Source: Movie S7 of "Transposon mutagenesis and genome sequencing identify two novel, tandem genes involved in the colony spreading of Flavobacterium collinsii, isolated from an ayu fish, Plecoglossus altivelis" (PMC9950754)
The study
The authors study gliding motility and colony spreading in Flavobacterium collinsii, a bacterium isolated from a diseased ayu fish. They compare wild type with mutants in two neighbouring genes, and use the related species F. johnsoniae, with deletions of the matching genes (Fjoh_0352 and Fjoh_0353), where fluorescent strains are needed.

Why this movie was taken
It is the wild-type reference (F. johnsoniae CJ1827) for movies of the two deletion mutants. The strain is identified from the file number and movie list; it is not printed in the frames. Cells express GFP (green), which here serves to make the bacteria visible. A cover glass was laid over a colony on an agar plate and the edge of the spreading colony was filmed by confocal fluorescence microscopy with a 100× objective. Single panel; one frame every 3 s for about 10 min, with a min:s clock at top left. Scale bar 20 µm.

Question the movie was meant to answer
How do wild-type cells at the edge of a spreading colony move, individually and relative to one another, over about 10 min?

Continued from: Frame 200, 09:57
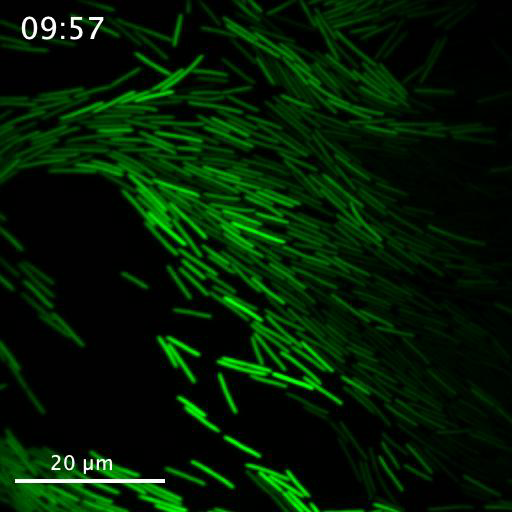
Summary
*F. johnsoniae* spreads here as flexible rods that glide along their long axes, align on contact and keep changing partners. From other work, a proton-driven GldL/GldM motor moves SprB adhesin along the cell, and SprB's grip on a surface pushes the cell forward (PMC8986121). GFP shows only position, so this drive is inferred. At 00:00 tapered rafts pointed toward bare ground. By 02:12 feeder rafts (about 0.2 µm/s) had outrun the tips and broadened them, and by 02:54 followers had overtaken a stalled leader on the lower flank. From 03:12 to 05:12 the middle tongue advanced at about 0.1 µm/s beside a colonyward stream. From 06:27 the formerly fanned upper group lined up as a raft; by 07:18 it had merged with that tongue, and by 08:27 the combined tip had left the field. On the lower flank, files formed, broke and regrouped, with single rods reaching about 0.4 µm/s after 08:30. From 09:00 a raft from the colony's interior glided outward at 0.5-0.7 µm/s, the fastest group in the movie. By 09:57 an opposing group was narrowing the bare ground. Growth is far too slow for these displacements; pushing may add to them. Much of the changing inner brightness was refocusing.

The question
Wild-type cells glide lengthwise, mostly outward but also colonyward, at speeds from near zero to about 0.7 µm/s. They travel in locally parallel rafts, yet slide past touching neighbours, leave, turn and rejoin, so the group is aligned but loosely bound. The movie answers this clearly in description: 00:00-02:12 shows recruitment, 03:33-04:33 and 09:30-09:57 opposing lanes, 05:12-06:27 a file forming and breaking, and 08:30-09:57 single cells passing slower ones. It answers only partly for mechanism, because SprB, motor activity and adhesion are unlabelled, focus hides inner cells, and the cover glass may alter motion. Gene effects need the mutant movies.

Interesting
1. Opposite streams ran in adjacent lanes (03:33-04:33 and 09:30-09:57). Cells may share an axis but choose direction individually; in other work, wild-type motors rotate both ways with a bias, and single cells move back and forth (PMC12239597). The motion is clear; the cause is uncertain. Tracking reversals with labelled SprB or a polar marker would test this.

2. Leaders often lagged behind followers, and a detached group barely moved for over 5 min. Yet a pair in the bare ground glided about 7 µm between 07:42 and 08:27, the foremost pair advanced by 09:57, and the fastest raft came from well behind the edge. Local moisture, filaments laid by earlier cells (described in PMC8269157) or individual SprB grip could explain this. I am confident of the early lag, not the cause. Vary agar moisture, pre-condition the surface and measure SprB per cell.

3. Contact turned rods into alignment without lasting attachment, as in the lone cell that turned along the upper raft at 01:36-02:06, the lone rod by 03:12 and the steep upper raft at 08:42-09:30. Mechanical steering of self-propelled rods could suffice, with moderate confidence. Compare cells of different lengths, and mix two differently labelled strains, including non-gliding or adhesin mutants, to separate steering, pushing and adhesion.

